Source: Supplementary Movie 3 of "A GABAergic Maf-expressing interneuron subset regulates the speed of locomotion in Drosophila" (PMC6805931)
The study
The authors map the neurons that express TJ in the larval nervous system, then silence or activate all of them, or chosen subsets, and examine crawling and body posture in freely moving larvae.

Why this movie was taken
It is part of the first test of the whole TJ-expressing population. A first-instar (L1) larva carries TJ-Gal4, UAS-TrpA1, so TJ neurons in the nerve cord and brain make TrpA1, a heat-activated channel that excites neurons on warming. The opening title card gives genotype, stage and 23°C (channel not activated). In the manual assay, larvae were watched on a grape-juice agar plate at 23°C, warmed to 31°C to activate the neurons, then returned to 23°C; which of these steps the movie includes, beyond the 23°C card, is not confirmed here. Single greyscale view of the whole animal; no fluorescent marker is described. Frame interval, playback speed and scale are not given.

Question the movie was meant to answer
Does activating all TJ-expressing neurons affect the larva's movement and body shape, and if so, how does any effect depend on temperature?

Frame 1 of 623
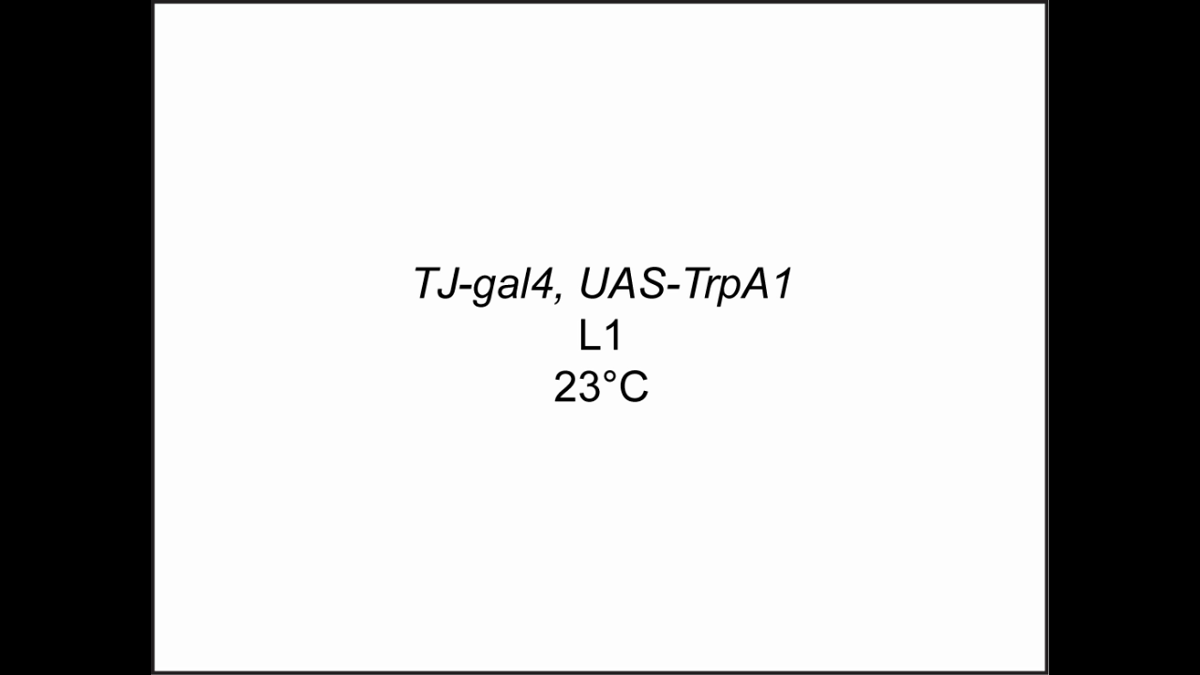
The animal to be filmed is a first-instar Drosophila larva, which crawls by passing waves of muscle contraction along its segmented body. In wild-type larvae, motor neurons in each segment of the nerve cord drive the body-wall muscles, and excitatory and inhibitory interneurons set when each segment contracts, how long it stays contracted and how left and right sides balance. A forward wave runs from tail to head, each segment shortening and then relaxing, while proprioceptors report contraction back to the cord. The soft body has no rigid skeleton, so posture also depends on this balance of muscle tone acting against internal fluid pressure.

In this larva, the TJ-expressing neurons make TrpA1, a cation channel that opens on warming and depolarises them. Exciting them all together asks whether the population can alter crawling or posture, though a whole-population effect cannot say which cells are responsible.

So far only the title card is visible, giving the genotype, L1 stage and 23°C. At that temperature TrpA1 should be largely closed, so the TJ neurons are probably firing in their native pattern and the larva should crawl normally. That baseline, not yet seen, is the comparison for any later warming.

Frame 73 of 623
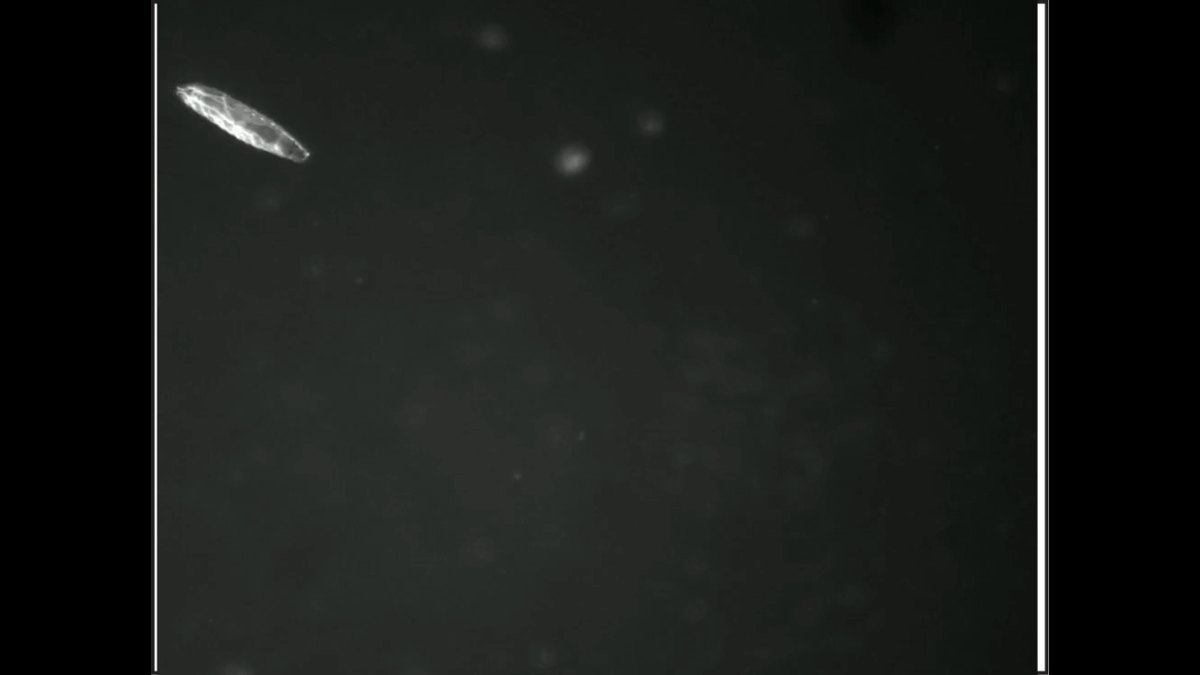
At 23°C the larva holds its body straight and extended, as expected if the TJ neurons are firing in their native pattern. It tapers smoothly to both ends, with no sideways bend and no obvious shortening of one stretch of body. Such a shape suggests that left and right body-wall muscles are pulling about equally and that internal pressure is keeping the relaxed segments long. TrpA1 is probably mostly closed, adding little drive to the motor circuits.

The bright branching lines inside the body are probably air-filled tracheae scattering light, rather than labelled neurons.

This is the first view of the animal, so it gives resting posture but not locomotion: one position cannot show whether a contraction wave is travelling, and head and tail are not clearly distinguishable here. Whether the larva crawls normally at this temperature depends on its displacement in later frames.

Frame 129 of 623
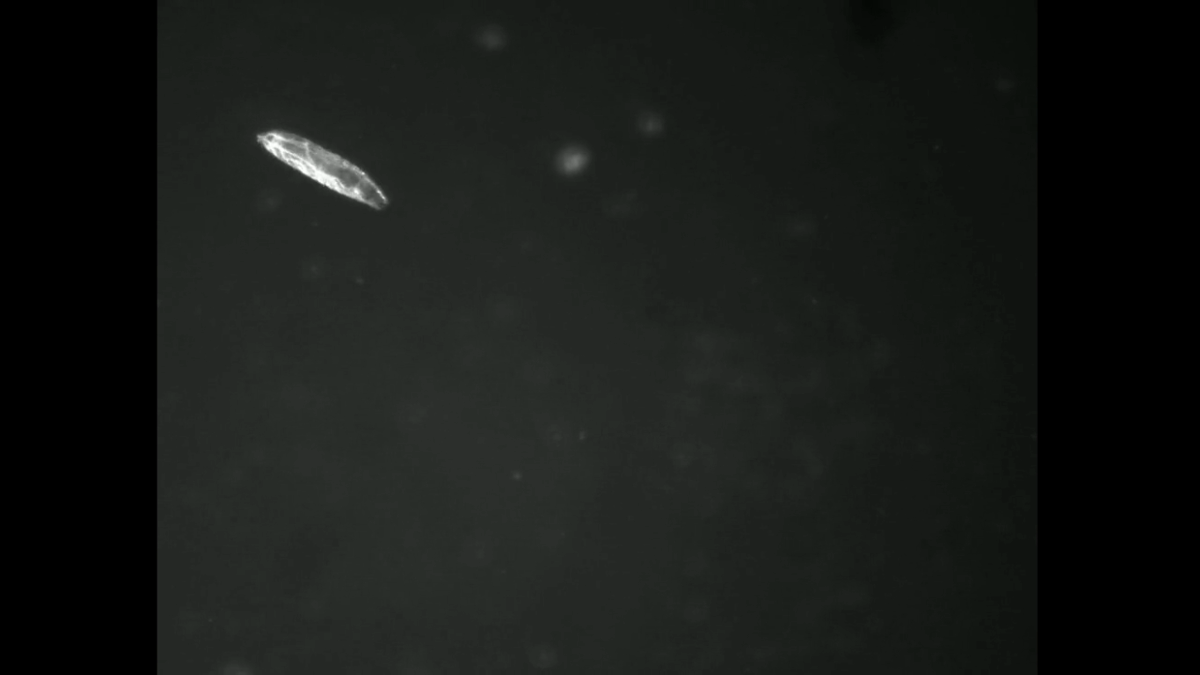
The larva is crawling steadily at 23°C, so its motor circuits are producing normal-looking propulsion with TrpA1 probably mostly closed. It travels about six-tenths of a body length along its own long axis without reversing, so the leading, narrower end is most likely the head, which frame 73 left open.

The advance comes as three strides about 20 frames apart, each covering roughly a fifth of a body length, so the rhythm is regular. In each, the tail starts first and the body shortens by about 5%; then tail and head jump forward together, and the body re-extends before the next stride. This fits the piston phase described in other larvae, in which head and tail move concurrently (PMC9199175). The front tip is rounded as the tail comes up and narrow once the body re-extends, probably as the head and mouthparts retract and reach out. The contraction of individual middle segments is not resolved.

The nearly straight path suggests balanced left and right muscle drive, giving the locomotor baseline that was missing.

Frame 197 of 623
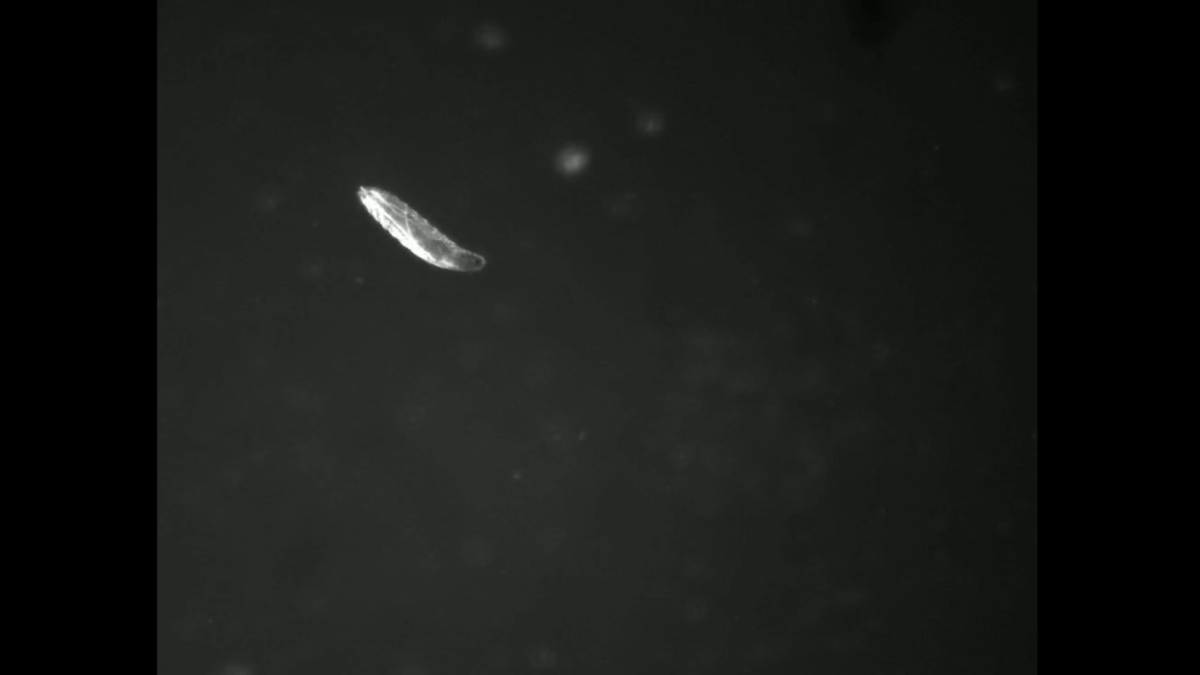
The larva keeps crawling forward, then bends its head to one side, so at 23°C the motor circuits can produce both propulsion and steering. The tail advances about three-quarters of a body length in four further strides about 20 frames apart. The head makes its larger advances in nearly the same intervals, so the stride rhythm described earlier continues, though individual middle-segment contractions remain unresolved.

The trunk's axis first drifts gradually to one side by roughly ten degrees. By the end, the front segments have bent about twenty degrees the other way, while the trunk stays nearly straight. Probably the muscles on the inside of the bend are contracting more strongly in the anterior segments alone, as shown for larval head sweeps (PMC3156121), with internal pressure keeping the head extended.

The bend forms as the head moves forward in the fourth stride, without a pause. In other work on larvae, large head sweeps begin after the previous wave has ended (PMC3156121), so this looks more like steering within a stride than a stop-and-sweep. It is most likely ordinary exploration rather than TrpA1-driven posture. The bend also strengthens the identification of this end as the head; whether a turn follows is not yet visible.

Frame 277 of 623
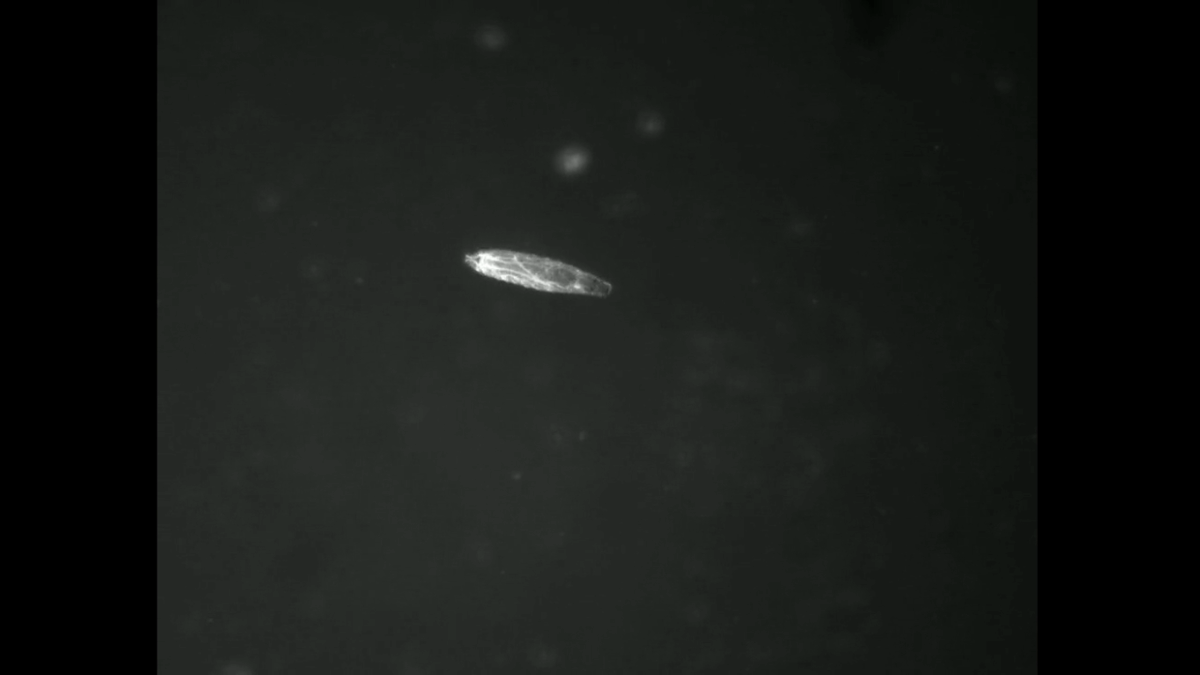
The larva completes the turn its head bend began, and it does so without interrupting its strides, so at 23°C its motor circuits combine steering with propulsion. The bend deepens to about thirty degrees over the next stride, then becomes a shallow curve along much of the body while the tail keeps advancing. The body then straightens on a new course, about twenty-five degrees from the trunk's axis when the bend began, and the larva continues forward. Probably the anterior segments anchor in the new direction and forward waves bring the posterior segments into line, as reported for larval turns (PMC3156121), while left and right muscle drive returns to balance. The quick recovery argues against a sustained one-sided contraction.

Over the interval, the tail travels a little over four-fifths of a body length in four strides, still about 20 frames apart. The head is rounded while the tail comes up at the start of each stride. After both ends have stepped forward it is narrow and extended, and it stays so while they briefly hold still, linking head extension to stride phase.

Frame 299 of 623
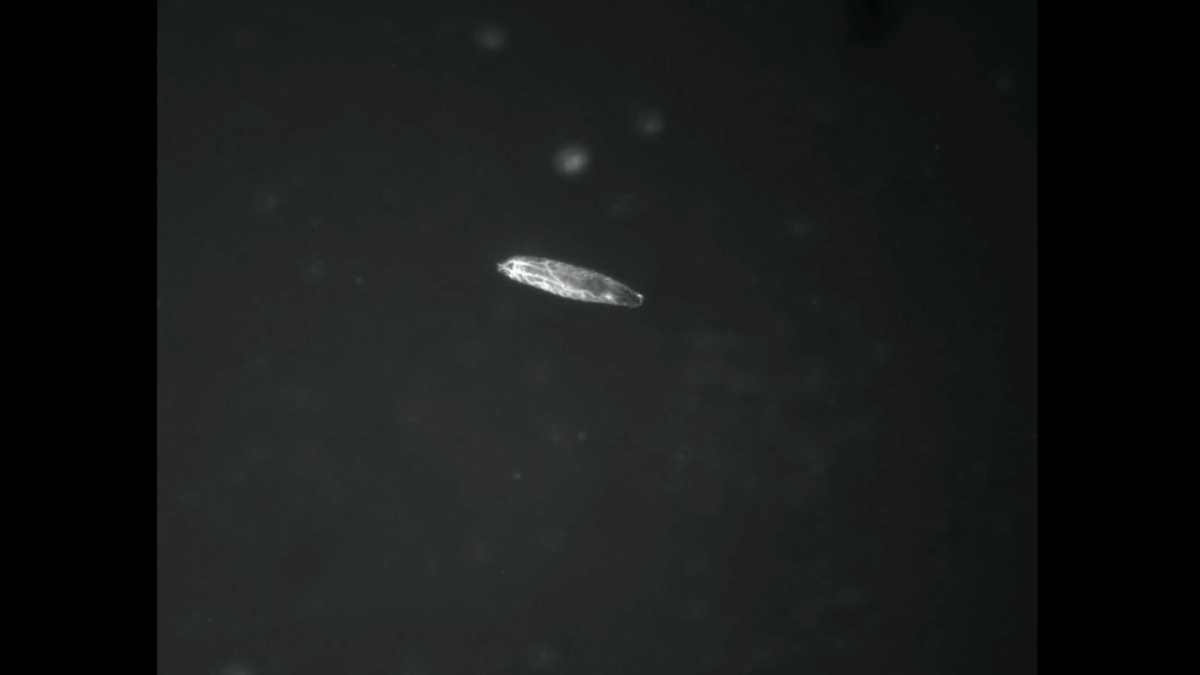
The larva takes what looks like one forward stride on its new course, advancing about a fifth of a body length, so the 23°C rhythm continues after the turn. Both ends first hold still. The tail then moves forward while the head barely advances, and the body shortens by roughly 6%. Both ends next make their largest step together, after which the tail stops and the head extends slightly further, restoring body length.

This tail-first order fits a forward wave starting in the posterior segments and probably driven by sequential motor neuron firing. The tail end becomes blunt as it moves and pointed again once it settles, probably because the terminal segments contract and then relax. It refines the earlier view that tail and head move almost together: the tail leads, then they share the main step. The wave along the middle segments remains unresolved.

Full re-extension, with little sideways bending, shows no sustained contraction.

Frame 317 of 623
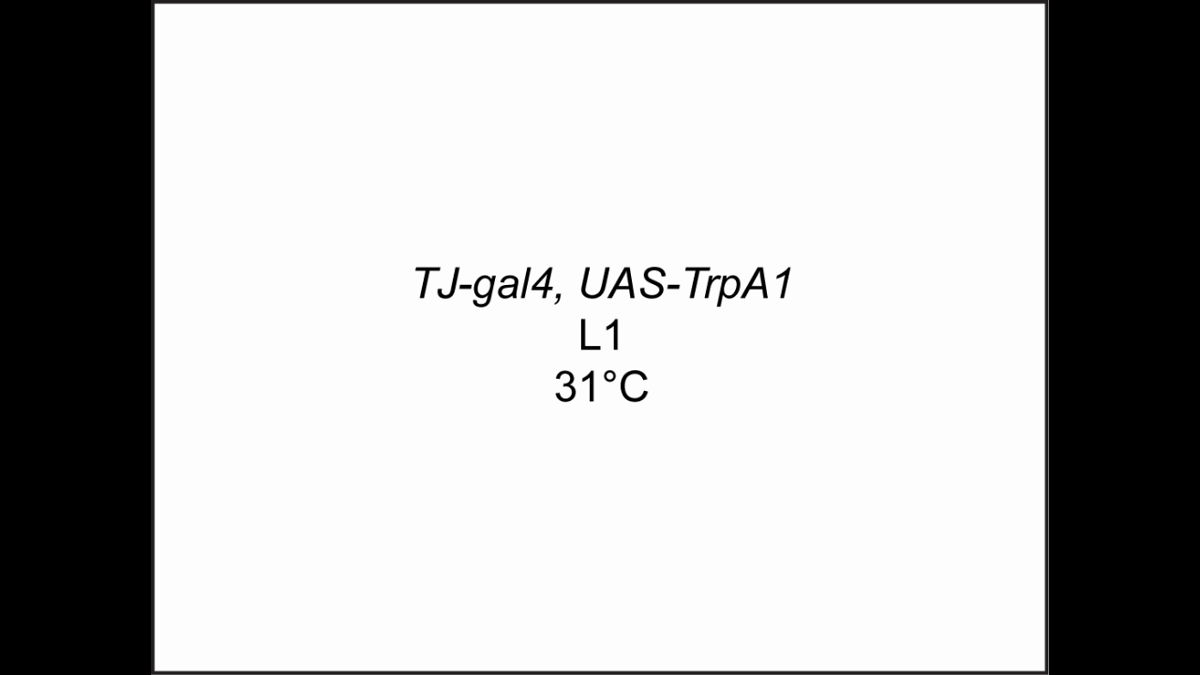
The next test is at 31°C, where TrpA1 should be open in the TJ neurons; the new card gives the same genotype and stage, so temperature is the only stated change. In other work, TRPA1 responds from about 25°C (PMC5772361); it is a cation channel, so its opening depolarises the neurons that carry it. Here that drive should reach all TJ neurons at once and last as long as the warmth, overriding the segment-by-segment timing that crawling needs. Because the population probably mixes excitatory and inhibitory cells, the result could be sustained contraction, relaxation or a disturbed rhythm.

The 23°C clip ends on one held image, so the larva's stillness just before the card is not a pause in crawling. No larva is visible now, so no response can be reported, and the cut may hide the onset. The 23°C baseline to compare is tail-first strides, full re-extension and quick recovery from bends. Warmth alone can also alter larval crawling, so any difference would need warmed controls lacking TrpA1 activation, or reversal on cooling, to tie it to these neurons.

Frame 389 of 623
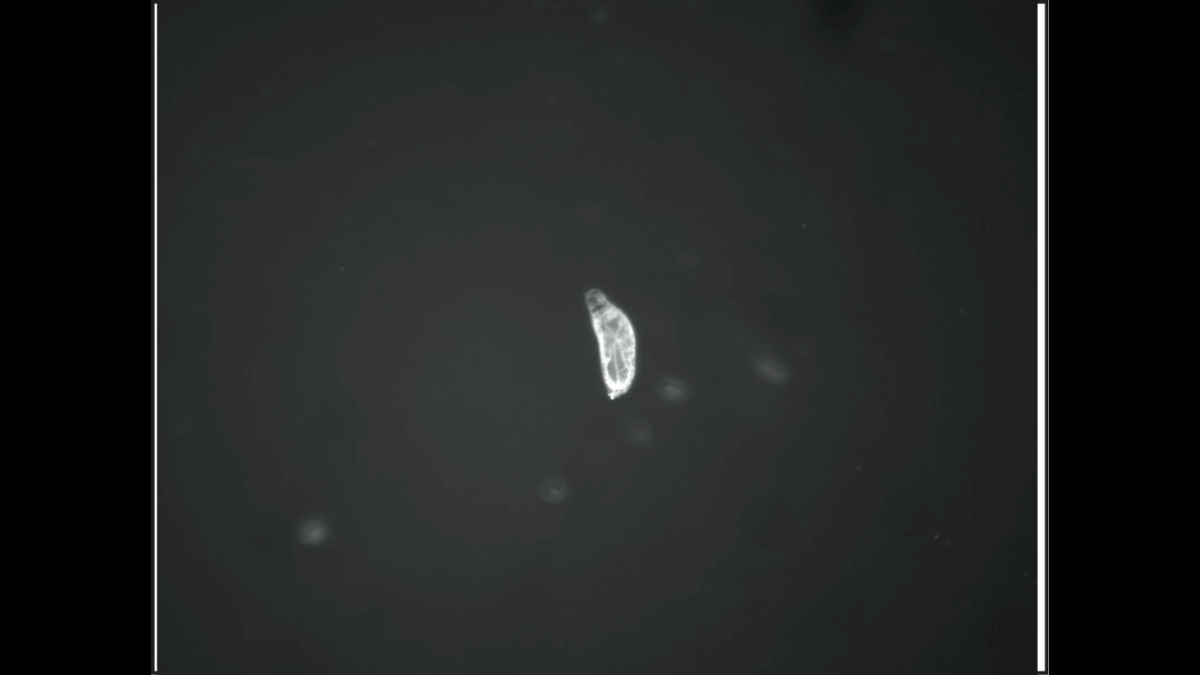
At 31°C, with TrpA1 expected to be open in the TJ neurons, the larva holds a compact, asymmetric posture unlike the straight, extended body first seen at 23°C. The whole body is only about two and a half times as long as it is wide, against about four times at 23°C. One flank bulges while the other is nearly straight, and a narrow end projects at an angle. The opposite end carries the small bright projections that marked the trailing end at 23°C, probably the posterior spiracles, so the narrow end is most likely the head. The shape suggests that longitudinal muscles in several segments are contracting together, more strongly along one face, and pushing incompressible body fluid outward to widen the trunk.

Activated TJ neurons could be driving motor neurons directly or through excitatory interneurons, or disturbing the inhibition that normally lets segments relax in turn. Whether the shortened face is lateral or ventral is unclear, because the larva may have rolled.

This is the first warmed view, in a different field, so it may not be the same animal, and a passing stride or head sweep remains possible. Paralysis or sustained contraction would require the posture to persist without travel.

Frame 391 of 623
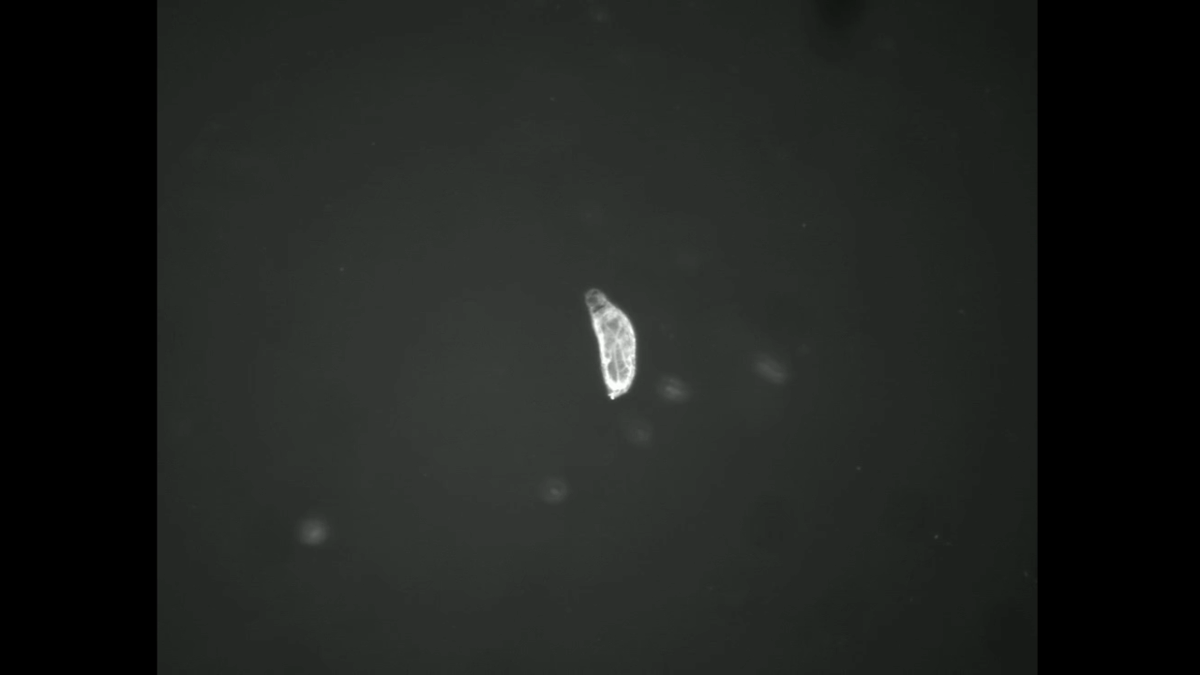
The larva does not visibly change: it keeps the same compact, one-sided posture, with the tail in place, the same flank bulging and the narrow, probable head end still angled from the trunk. Only two frames separate the views, too short to tell sustained contraction driven by the TJ neurons from a pause within a stride or head sweep. At 23°C, both ends also held still briefly before the tail led the next stride, so stillness this short is not evidence of paralysis. What would separate the two is whether the shortened segments relax and re-extend, as they did at 23°C, or stay contracted while the warmth lasts.

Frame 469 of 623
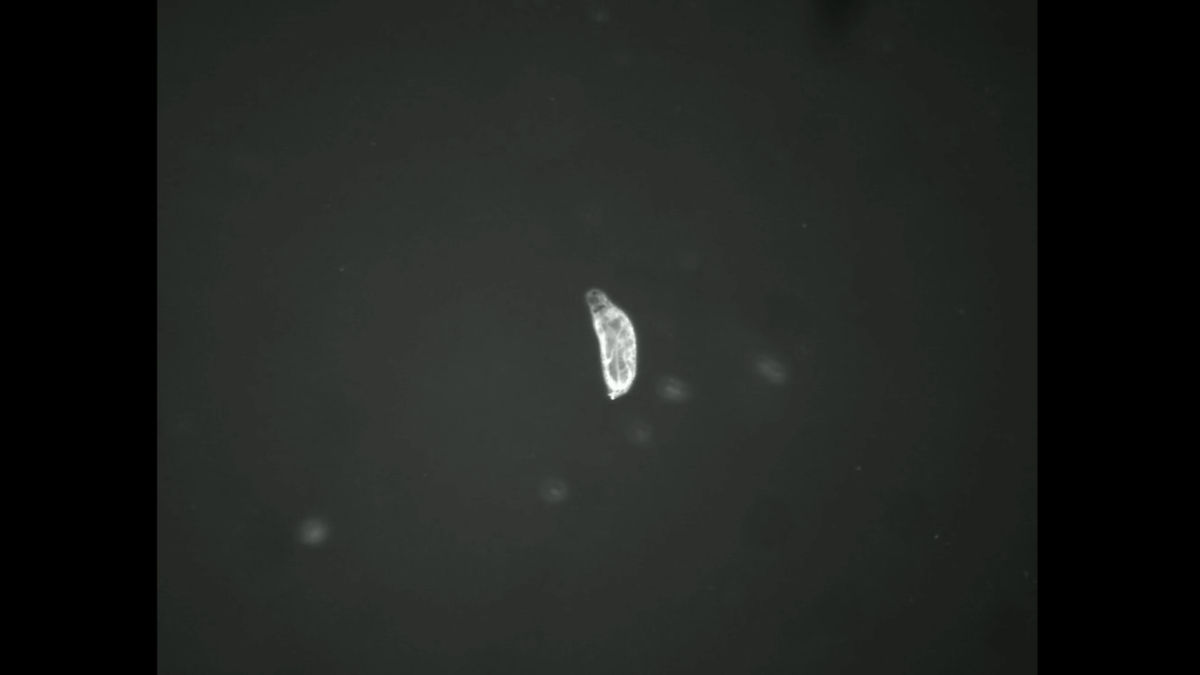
The larva stays locked in the same shortened, one-sided posture, so at 31°C its motor system is producing neither crawling waves nor the re-extension that followed each stride at 23°C. Tail and head keep their places to within about one percent of body length, the flank still bulges and the head end stays angled. Body length holds steady, whereas at 23°C it rose and fell by about 5% with every stride. A 23°C stride took about 20 frames, and about 80 frames, as long as this interval, held four strides and carried the larva over four-fifths of a body length. If both clips play at the same speed, this is too long for the pause within a stride or head sweep that earlier notes left open.

The compact trunk suggests contraction rather than loss of muscle drive, although a limp larva might also keep a bend passively. Probably steady TJ-neuron firing keeps motor neurons active in many segments together, so muscles contract tonically and no segment relaxes to let a wave pass. Which TJ cells do this, and whether heat alone contributes, remains open; recovery on cooling would argue against permanent damage.

